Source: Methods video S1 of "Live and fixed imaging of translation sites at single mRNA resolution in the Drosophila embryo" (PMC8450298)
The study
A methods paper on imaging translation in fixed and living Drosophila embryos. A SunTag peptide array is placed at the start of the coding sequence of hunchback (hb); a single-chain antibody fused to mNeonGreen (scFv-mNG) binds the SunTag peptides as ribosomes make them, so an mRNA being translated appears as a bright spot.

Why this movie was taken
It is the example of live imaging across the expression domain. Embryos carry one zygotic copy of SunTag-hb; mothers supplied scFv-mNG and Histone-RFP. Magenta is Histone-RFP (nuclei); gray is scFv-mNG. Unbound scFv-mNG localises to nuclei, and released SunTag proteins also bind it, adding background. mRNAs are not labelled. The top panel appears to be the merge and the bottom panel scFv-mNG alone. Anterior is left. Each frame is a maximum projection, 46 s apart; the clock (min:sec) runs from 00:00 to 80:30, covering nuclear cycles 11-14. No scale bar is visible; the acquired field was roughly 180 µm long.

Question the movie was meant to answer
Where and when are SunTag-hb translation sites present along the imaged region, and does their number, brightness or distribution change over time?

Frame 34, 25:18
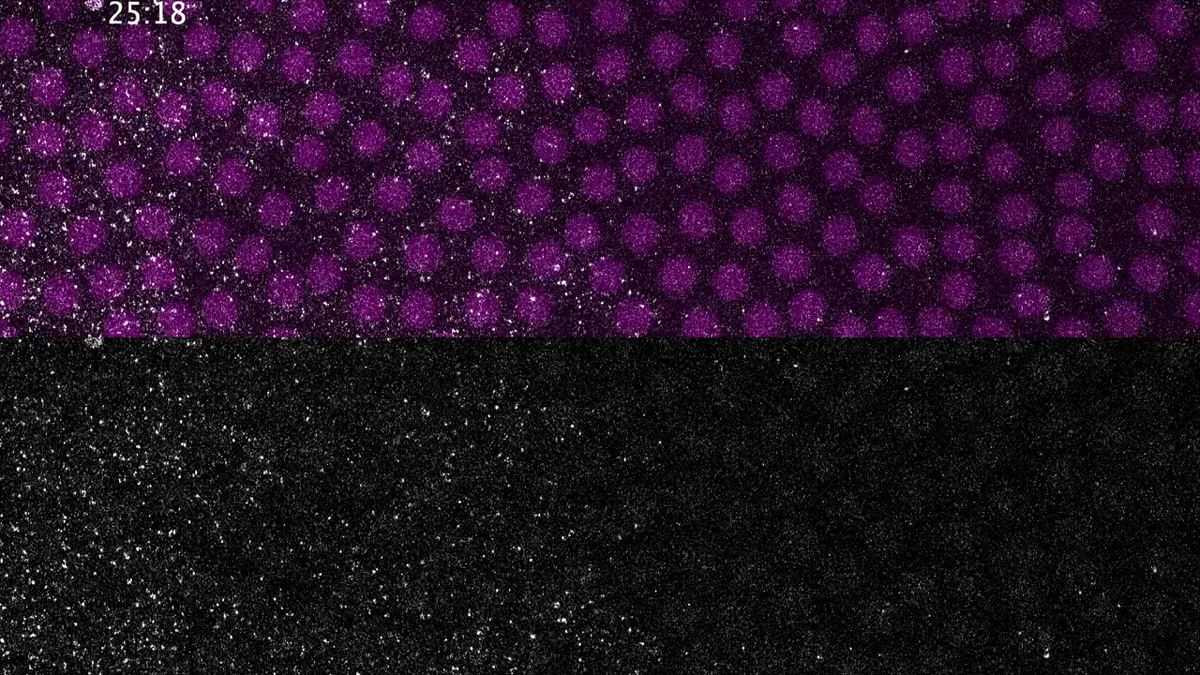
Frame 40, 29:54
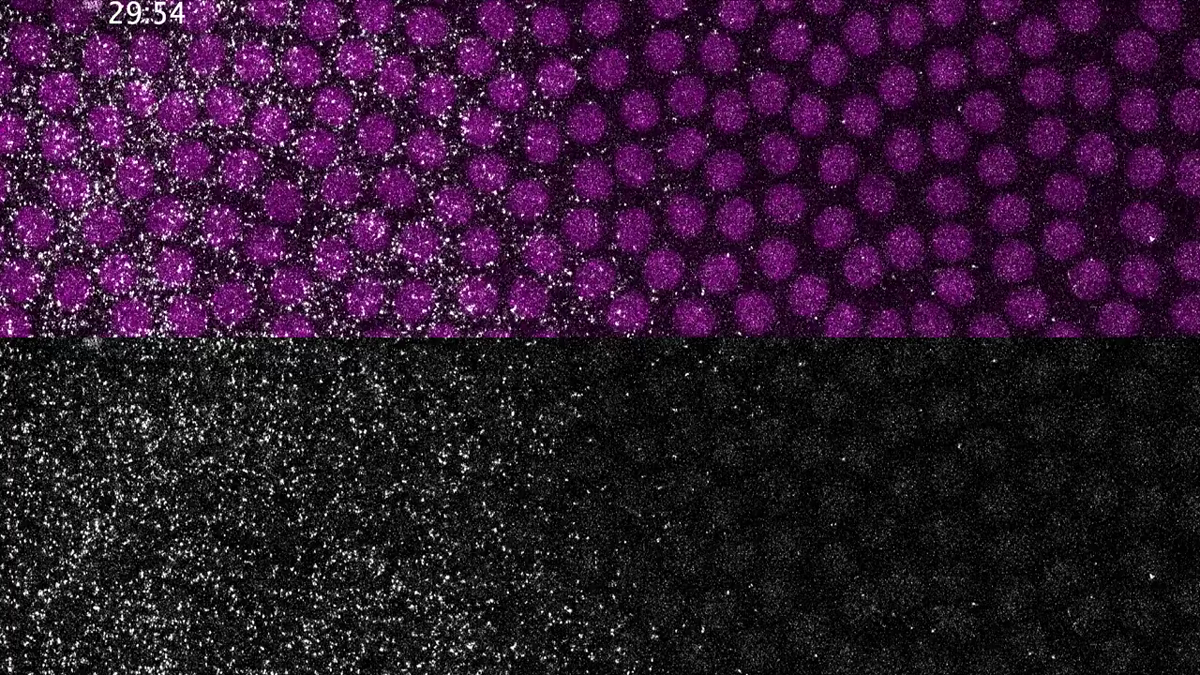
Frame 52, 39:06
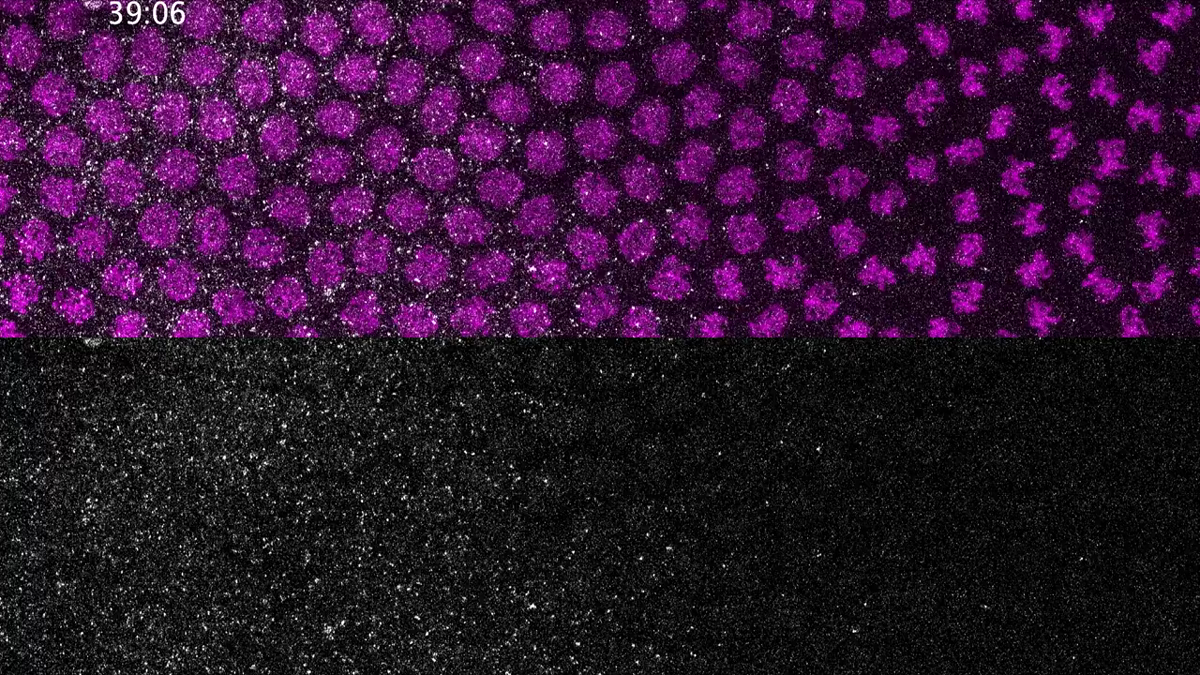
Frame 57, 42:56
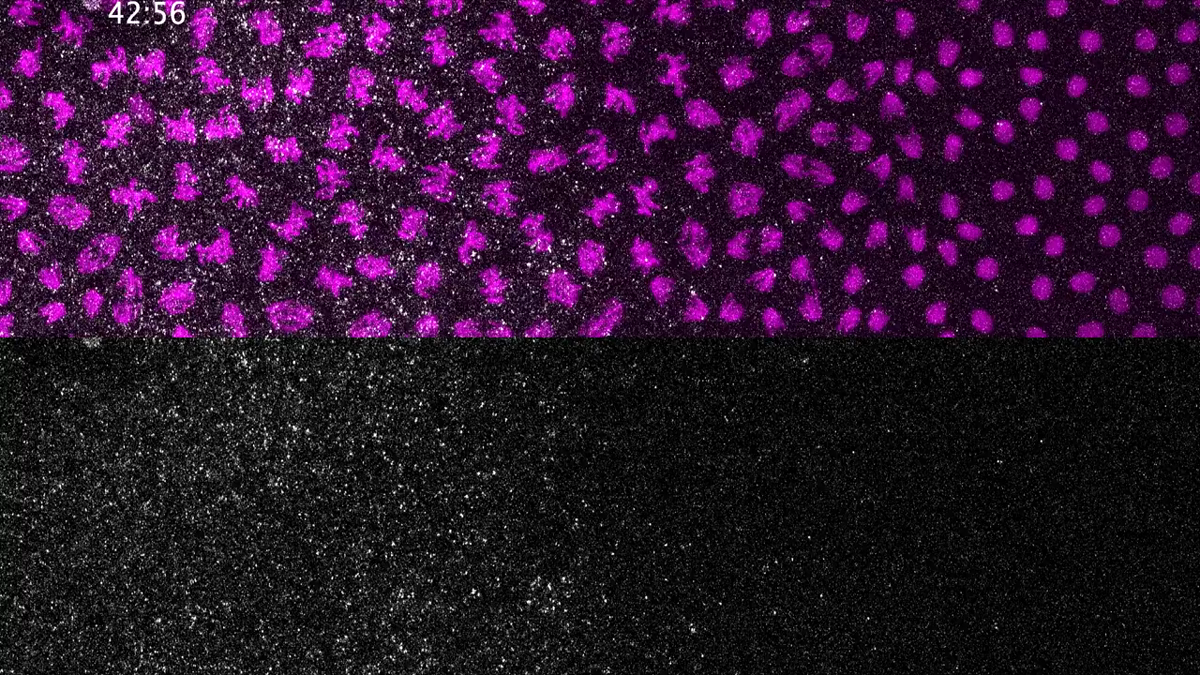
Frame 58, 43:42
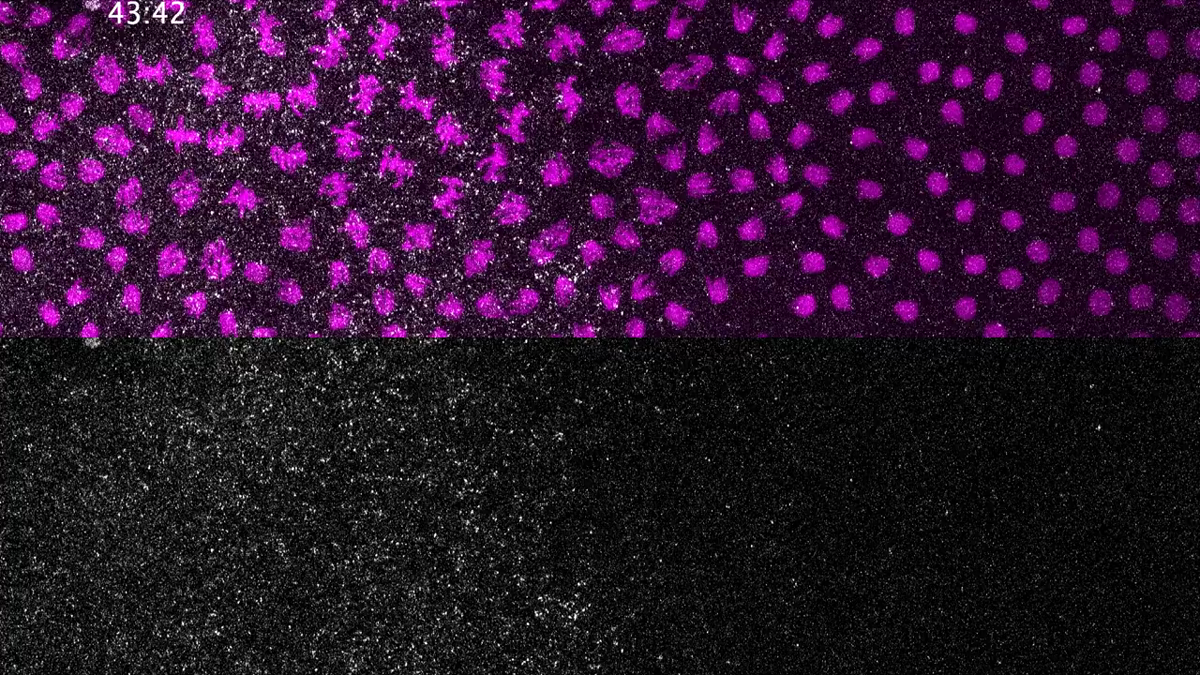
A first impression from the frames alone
Anterior nuclei fill with probable SunTag-Hb only in cycle 14, many minutes after heavy translation. Seen: anterior nuclei barely stand out from bright cytoplasm throughout cycle 13 interphase, although translation is at its peak. In cycle 14 they stand out from about 54:00, nearer mid-field only by about 65:00, and keep brightening to about 74:00, when few translation spots remain. The gain exceeds the visible loss of cytoplasmic haze. Established knowledge: Hb is a nuclear protein and mitosis resets import. Inference: a protein coated with many scFv-mNG molecules may enter slowly, import capacity may rise in cycle 14, or protein may arrive from deeper cytoplasm or from translation too dim to see. Probe redistribution onto Hb already in nuclei is another possibility.

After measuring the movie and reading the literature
Tagged Hunchback fills nuclei late, in cycle 14
In one fly embryo, the glow from tagged Hunchback protein builds up in front-half nuclei only several minutes into the 14th nuclear cycle, after most bright translation spots there have gone, a late rise the authors' companion paper already describes as nuclear import.

The deciding tests could not be run: no Hb antibody, bleaching, translation block, z-stack or second embryo is available. What follows is a firm observation with an untested cause.

Hunchback acts in the nucleus, so import is a late step of its expression. scFv-mNG marks ribosomes making SunTag-Hb, released SunTag-Hb, and free probe, which carries a nuclear localisation signal. The first reader noticed that anterior nuclei fill only in cycle 14, after translation peaks.

That holds. Near the cycle-13 translation peak, 0 of 39 and 0 of 41 nuclei at x<400 exceeded 1.5 times local cytoplasm, while 17 of 17 and 20 of 20 posterior nuclei holding free probe did. In cycle 14 the anterior count goes from 1 of 73 at 52.9 min to 69 of 71 at 59.8 and 74 of 74 at 74.4. Of nuclei tracked back to about 50 min, 65 of 65 at x<600 more than doubled, 12 of 17 at 600-800, and 0 of 68 beyond. Flat posterior nuclei and Histone-RFP rule out gain or focus as the main cause. At equal age after mitosis, nucleus/cytoplasm is 24/22 in cycle 13 and 41/15 in cycle 14, so the short cycle is not the whole reason.

Some measurements cut the other way. Cycle 13 is not blank: one anterior bin gains slowly (0.26 per min), and 16 of 41 nuclei at x<400 exceed the posterior median by more than 8 units, though none by more than 20. The projection sets only an upper bound. Cytoplasm is flat at 15 while nuclei double after 62 min, so some signal may come from dim translation or deeper cytoplasm. Filling is about 3 min later at x 400-600, but the next bin breaks the order.

Best explanation: delayed accumulation of labelled SunTag-Hb, since the rise is confined to the region that translated it. Import of intact protein is inferred. The lag may belong to the bulky scFv-coated cargo, to haze that is still polysomes, or to cycle-14 import. Late labelling of Hb already in nuclei remains possible; the companion's probe-dose controls tested translation pattern, not nuclear filling.

The protocol paper does not report this in the text read or in any figure. Its companion does, for this movie: later in nc14 nuclear SunTag-Hb signal increases, 'consistent with nuclear import'. Ordered nuclear entry is known in Xenopus. What is added is counts, a lag and an age-matched comparison in one embryo.

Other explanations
Probabilities are for the main cause, except 3.

1) Late labelling: Hb already nuclear but dark, probe binds later (about 0.15). For: heavy early demand for probe; scFv carries an NLS. Against: extra scFv copies and NLS-less scFv left the cycle-14 translation band unchanged, but that did not test nuclear filling; posterior free probe is not drawn down. Not excluded.

2) Free NLS-scFv returning as SunTag protein is degraded (about 0.08). Against: anterior nuclei reach 86, posterior free-probe nuclei 18; it would need local probe enrichment.

3) New synthesis from dim sites or deep cytoplasm feeding the rise (about 0.35 as a contributor; overlaps the main explanation). For: visible cytoplasm flat at 15 while nuclei go 44 to 86; bins 1-2 still have 51 and 142 spots at 53 min. Against: under 10% of anterior mRNAs translated in early cycle 14 in fixed embryos.

4) Display, focus, nuclear elongation or projection (under 0.05). Against: flat RFP and flat posterior nuclei in the same frames. Can alter amplitude, not the AP pattern.

5) Import of all cargo starting in cycle 14 (under 0.02). Against: 20/20 posterior nuclei hold free probe in cycle 13. A change specific to large or weak cargo remains part of the untested cause.

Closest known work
Nearest: PMC8077512 (opened), the companion paper. Same: 'Later in nc14, no translation sites are detected and instead the intensity of the nuclear SunTag-Hb signal increases, consistent with nuclear import (Fig. 5Bii)'; fixed nc13 embryo with cytoplasmic NG signal anteriorly, mainly nuclear posteriorly. Left as new here: a nuclear time course with counts, the age-matched nc13/nc14 comparison, and the lag inside cycle 14, in one embryo. Its figures and supplements could not be viewed and may show part of this.

PMC9537182 (opened by keyword): in Xenopus, maternal proteins enter nuclei in an order set largely by importin affinity. Same idea; different organism, untagged proteins.

PMC2720536 (opened by keyword): model of Bcd and Hb patterning; notes nuclear Bcd is released and re-concentrated at each mitosis. No Hb import data found.

PMC3398401 (opened by keyword): gap-gene model from cycle 13; no import kinetics found.

PMC12148021 (opened by keyword): C. elegans SunTag; dim spots are mature labelled protein. No delayed nuclear entry found.

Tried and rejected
Display or saturation: rejected by flat posterior nuclei, flat RFP, few clipped pixels. Late rise in spot counts as renewed translation: not accepted, probably texture of bright nuclei (inference). Late cycle-13 jump in excess as filling: rejected, posterior nuclei enter mitosis first and the reference falls. Nuclear age alone: rejected by age matching. 'No cycle-13 filling at all': rejected, bin 1 gains 0.26 per min. Smooth front-to-back wave over the whole domain: rejected, bin 3 breaks the order. Gain exceeding haze loss as proof of a hidden source: rejected, a projection is not a mass balance. mmc2 as replicate: no stage series. Searches gave no direct comparison of Hb import in cycles 13 and 14.

